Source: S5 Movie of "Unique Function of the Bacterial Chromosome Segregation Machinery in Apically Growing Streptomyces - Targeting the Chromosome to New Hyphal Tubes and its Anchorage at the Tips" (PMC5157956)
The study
The authors study Streptomyces coelicolor, a filamentous bacterium whose hyphae grow at their tips, branch, and hold many chromosome copies. They label the chromosomal replication origin region (oriC) and use time-lapse microscopy to ask how chromosomes are distributed in vegetative hyphae and whether the segregation proteins ParA and ParB play a part.

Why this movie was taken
It is part of the analysis of branch formation, and is the parA deletion strain (AK115), to be compared with a matching movie of the strain with ParA intact. Red is TetR-mCherry, which binds an array of tetO repeats inserted about 29 kb from oriC, so a red focus marks an oriC region. Grey is the transmitted-light (DIC) image showing the hyphae. Single panel, red over grey; hyphae grown under agar at 30°C, one image every 10 min, printed clock 0 to 90 min. A scale bar is drawn; its length is not stated for the movie (1 µm in the related figures).

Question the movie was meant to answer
Without ParA, where are the oriC foci in a hypha and its branch over time, and how does the branch grow?

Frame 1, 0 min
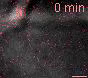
A Streptomyces coelicolor hypha is a long, walled compartment that holds many uncondensed chromosome copies, with only occasional cross-walls. In Streptomyces generally, it extends only at its tips, where DivIVA organises the wall-building machinery, and it branches when a new DivIVA focus on the lateral wall starts another growth site. A new branch begins without its own DNA, so chromosomes must enter from the parent hypha. ParB binds parS sites clustered around oriC, and the ATPase ParA, which also associates with tips, is thought to move or anchor that complex. This strain lacks ParA, so the movie tests whether origins still reach a branch, how far behind its tip they lie, and whether the branch grows normally.

At the start, the parent hypha crosses the upper-left corner, and TetR-mCherry is concentrated at one place within it, so at least one oriC region lies there. Compression blurs this signal, so it could be one origin or several close together. No branch is evident yet: the agar beside the hypha has no clear outgrowth or distinct oriC focus. The fainter relief to the right may be another, out-of-focus hypha. Whether the labelled origin sits near a future branch site cannot yet be told.

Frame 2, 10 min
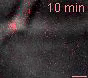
The parent hypha still has a strong oriC signal, but that signal now lies at a different place along it. The hypha and the neighbouring out-of-focus relief have shifted together, so most of the apparent displacement is stage or agar drift. Relative to the hypha, the main TetR-mCherry focus still appears farther along its length, by somewhat over half a scale bar. A chromosome could have been repositioned without ParA, for example by replication, crowding or passive mixing of the nucleoid. Equally, one origin may have left focus while another entered it. With 10 min between images and this compression, the two cannot be separated, so I would not call this segregation.

A second, weaker signal lies about 1.4 scale bars away, on the other arm of a clear bend in the parent. It is roughly half as strong as the main focus and well above the agar noise, so it is probably a second origin region, although compression blurs its outline. Between the two signals, the side wall bulges slightly on the outer side of the bend, perhaps an early branch site. There is no definite outgrowth and no origin outside the parent hypha.

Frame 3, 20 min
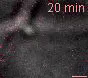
The parent hypha has started a branch. The slight side-wall bulge at 10 min is now a short, blunt outgrowth, a little under one scale bar long, pointing away from the hypha at a steep angle, so it was probably an early branch site. This new polarity centre, presumably organised by DivIVA, is inserting wall locally while turgor pushes the softened wall outward. Lack of ParA therefore does not prevent branch initiation here, although one branch cannot show whether its timing or speed is normal.

The outgrowth contains no distinct TetR-mCherry focus, consistent with a branch starting to extend before an origin enters. In the parent, the strong focus beside the branch base has given way to weak, diffuse signal along the hypha. The origin has probably left the focal plane or moved, but bleaching and compression could also contribute; the fading does not show chromosome loss or entry into the branch.

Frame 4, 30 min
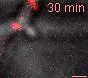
The young branch is still elongating, and its DNA has not visibly followed. It is now a narrower, more rod-like outgrowth whose tip lies roughly a quarter of a scale bar farther out, so wall synthesis has probably become focused at the tip. That advance is small, close to what drift and blur could produce, so it is a weak measure of growth rate.

TetR-mCherry is strong again in the parent hypha: one origin region, or a tight group, lies about half a scale bar to one side of the branch base, and another lies almost two scale bars away along the hypha. This recovery makes bleaching or chromosome loss an unlikely cause of the fading at 20 min; a focus change is simpler. The branch has no distinct focus, and the faint signal at its base is near noise. An origin is therefore close to the entrance, but proximity alone shows neither recruitment nor a block caused by losing ParA.

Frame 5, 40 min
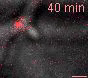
The branch remains without a visible origin 20 min after it became a clear outgrowth, while an oriC region sits in the parent hypha near its entrance. Its tip lies about a quarter of a scale bar farther out, but the branch base and neighbouring relief have shifted in much the same direction, so real elongation in this interval is small or unresolved.

The TetR-mCherry focus beside the branch is brighter, with a wider faint halo, and its centre keeps roughly the same distance from the base, so the origin has not clearly moved toward the branch. Weak signal now reaches the branch neck. This could be a second, out-of-focus origin or unbound TetR-mCherry spread by compression; it is not a discrete focus, so I would not call it entry.

The more distant origin has faded to a trace, probably by leaving focus. The absence of an origin is not yet a sign of failed delivery. New branches start without DNA, and in the matching ParA-positive movie the origin is also still at the branch base two frames after the outgrowth first appears.

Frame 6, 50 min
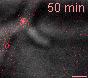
The branch has entered a phase of rapid tip extension while its visible origins stay behind. Its tip advances by almost one scale bar while its base barely moves, so this is real growth, unlike the uncertain gain from 30 to 40 min. The branch is now almost two scale bars long and still slender, as expected if turgor-driven wall insertion is concentrated at its tip. Without ParA and with no visible origin inside, it can still elongate, probably using proteins and wall precursors supplied by the parent cytoplasm.

The nearer TetR-mCherry focus is dimmer and sits more nearly opposite the branch mouth, but remains in the parent. The gap from branch tip to nearest visible origin therefore widens from about 1.6 to 2.4 scale bars. The weak neck signal has not developed into a focus, weakening the case for entry at 40 min. A second signal appears almost two scale bars away, on the arm of the parent opposite the one that held the distant origin at 30 min. It is probably a different origin region rather than the earlier one returning to focus. A dim or out-of-focus origin in the branch remains possible.

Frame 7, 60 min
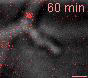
The branch keeps up the fast tip extension seen from 40 to 50 min. Its tip gains a little under one scale bar again while the base and neighbouring relief barely move, taking the branch to about 2.7 scale bars. Two successive intervals at similar speed suggest an established polar growth zone, with DivIVA-directed wall synthesis probably now steady. The branch stays slender and nearly straight, so ParA loss has not stopped sustained elongation here.

The strong TetR-mCherry focus now lies about half a scale bar farther along the parent, away from the branch mouth. This exceeds the drift, but could be chromosome movement or a different origin coming into focus. Either way, the nearest clear origin is now about 3.1 scale bars from the branch tip, up from 2.4. Weak signal at the branch mouth forms no discrete focus, so origin entry is still not shown. On the opposite arm of the parent, the second signal persists, weaker and more spread out, and another appears farther along at the edge of view. The parent therefore probably carries several origin regions on both sides of the branch.

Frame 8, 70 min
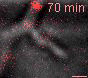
The branch is still extending at its tip, while the strongest origin signal lies still farther back in the parent. The tip gains about half a scale bar after allowing for slight drift in the same direction, taking the branch to about three scale bars. This is slower than the previous two intervals, but polar wall synthesis clearly continues without ParA.

The bright TetR-mCherry focus is about 1.6 scale bars from the branch mouth, up from about 0.9. Either this origin moved along the parent or another came into focus. Its larger, brighter signal could be several origins together.

A broader, weaker patch has strengthened at the branch mouth, making a second, out-of-focus origin there more plausible than at 60 min. It is still on the parent side, roughly 3.3 scale bars behind the tip. Diffuse signal partway along the branch now rises above the agar, at about half the strength of the mouth patch. It forms no focus and spills past the branch wall, so compression is the likelier cause, but a dim, out-of-focus origin inside cannot be excluded. Entry is still not shown.

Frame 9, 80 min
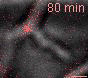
An oriC region now sits at the branch entrance but still in the parent hypha. The diffuse TetR-mCherry patch seen there at 70 min has given way to a compact focus within about a third of a scale bar of the same place once drift is allowed for, so an origin already near this spot most simply came into focus. The strong focus farther back has faded, leaving diffuse signal between its former place and the entrance. It could have travelled to the entrance, but the earlier patch makes that less likely. The diffuse signal in the branch has gone, which argues against an origin having settled there, and the nearest origin lies about 3.3 scale bars behind the tip.

Branch extension appears to stop. The tip's small apparent advance is no more than the drift of the whole field, although a tip tilting out of focus would look the same. A single interval cannot tie this to missing DNA.

Another hypha, with weak, diffuse TetR-mCherry signal, appears beyond the tip. It has either grown in or come into focus, and is not part of this branch.

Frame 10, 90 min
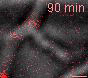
The branch ends the movie without a visible origin, 70 min after it became a clear outgrowth, and its tip has all but stopped advancing. The tip shows no measurable gain over this interval, and the branch remains about three scale bars long. A second interval without clear growth supports a real slowdown after the rapid growth from 40 to 70 min, though a tip leaving focus could look similar. Lack of DNA could limit growth, but this movie cannot show cause.

In the parent, the compact oriC focus at the entrance gives way to two weaker TetR-mCherry patches, about half and 1.3 scale bars to either side of the mouth. Replicated origins may have separated, or different origins may have come into focus. A strong focus also appears farther away, probably in the parent's continuation. Origins therefore remain in the parent, and the one at the entrance at 80 min did not visibly go in. In the matching ParA-positive movie, a strong origin focus is inside the branch three frames after the outgrowth first appears, and origin signal stays close behind the advancing tip. The contrast fits ParA helping to deliver origins into branches, but it compares one branch with one branch.

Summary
A *Streptomyces* hypha carries many chromosomes in a shared compartment and grows by inserting wall at polar sites. A branch starts without DNA, so chromosomes must enter from the parent. Here, without ParA, the parent's side wall bulged slightly at 10 min, on the outer side of a bend, and formed a clear outgrowth by 20 min. The branch gained little length to 40 min, then its tip advanced nearly one scale bar per 10 min to 60 min and about half to 70 min, reaching roughly three scale bars. From 70 to 90 min it did not measurably advance. Branch initiation and sustained polar growth therefore occurred without ParA, presumably driven by DivIVA-directed wall synthesis and turgor. A slow start is not itself a sign of ParA loss: an *S. coelicolor* growth model gives new branches about half the speed of established ones at first (PMC3297577).

Clear TetR-mCherry origin foci stayed in the parent, on both sides of the branch. They shifted, brightened and faded, through movement or focus change, and one sat at the entrance at 80 min. By 90 min, patches lay on either side of the mouth. The branch never showed a distinct origin focus; faint diffuse signal in it at 70 min was gone by 80 min.

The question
Largely answered for this one branch. Without ParA, every clear origin focus lay in the parent, and none was discrete inside the branch during 70 min after outgrowth. The nearest clear origin lay about 2.4 scale bars behind the tip at 50 min and just over three from 60 to 80 min, as the tip advanced without an origin following. The branch grew slowly, then rapidly, then almost stopped. Frames at 20, 50, 70 and 90 min show this best.

In the matching ParA-positive movie (S4), the origin is still at the branch base two frames after the outgrowth appears, is inside one frame later, and then stays close behind the tip. The two movies therefore differ not at the start but in whether an origin then enters and follows. This supports a role for ParA in delivering origins to branches. Compression, focus changes and 10-min spacing could hide a dim origin here, and oriC foci do not show the rest of the chromosome. S4 carries no clock, and one branch per strain cannot establish that ParA loss caused the absence or the slowdown; many branches are needed.

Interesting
1. The branch emerges on the outer side of a bend that the parent already had before any clear outgrowth (10, 20 min). *Streptomyces* branches are reported to favour the outer side of curved hyphae, and *Bacillus* DivIVA prefers negatively curved membrane (PMC3297577), so curvature may help place the branch even without ParA. Moderate confidence in the position, low in the cause, from one branch. Test: image DivIVA-GFP in hyphae grown in curved microchannels, with and without ParA.

2. The tip stops as another hypha appears nearby (80, 90 min). Crowding, local nutrient depletion or contact could slow growth, as could missing DNA or a tip tilting out of focus. ParA also binds the tip protein Scy (PMC3718342), so its loss could alter tip growth directly; in *S. venezuelae* sporogenic hyphae, though, loss of ParA sped extension about 1.5-fold (PMC4852455). Low confidence. Test: use z-stacks and compare isolated and approached tips, with and without chromosomal DNA staining.

3. Origin signals change position in the parent without ParA, including a focus at the branch mouth that gives way to patches on either side (80, 90 min). Replication or nucleoid mixing might move origins independently of ParA, so an origin can be at the entrance without being drawn in. Moderate confidence that the signals change, low that origins move. Test: track origins in fast z-stacks with a replisome marker.

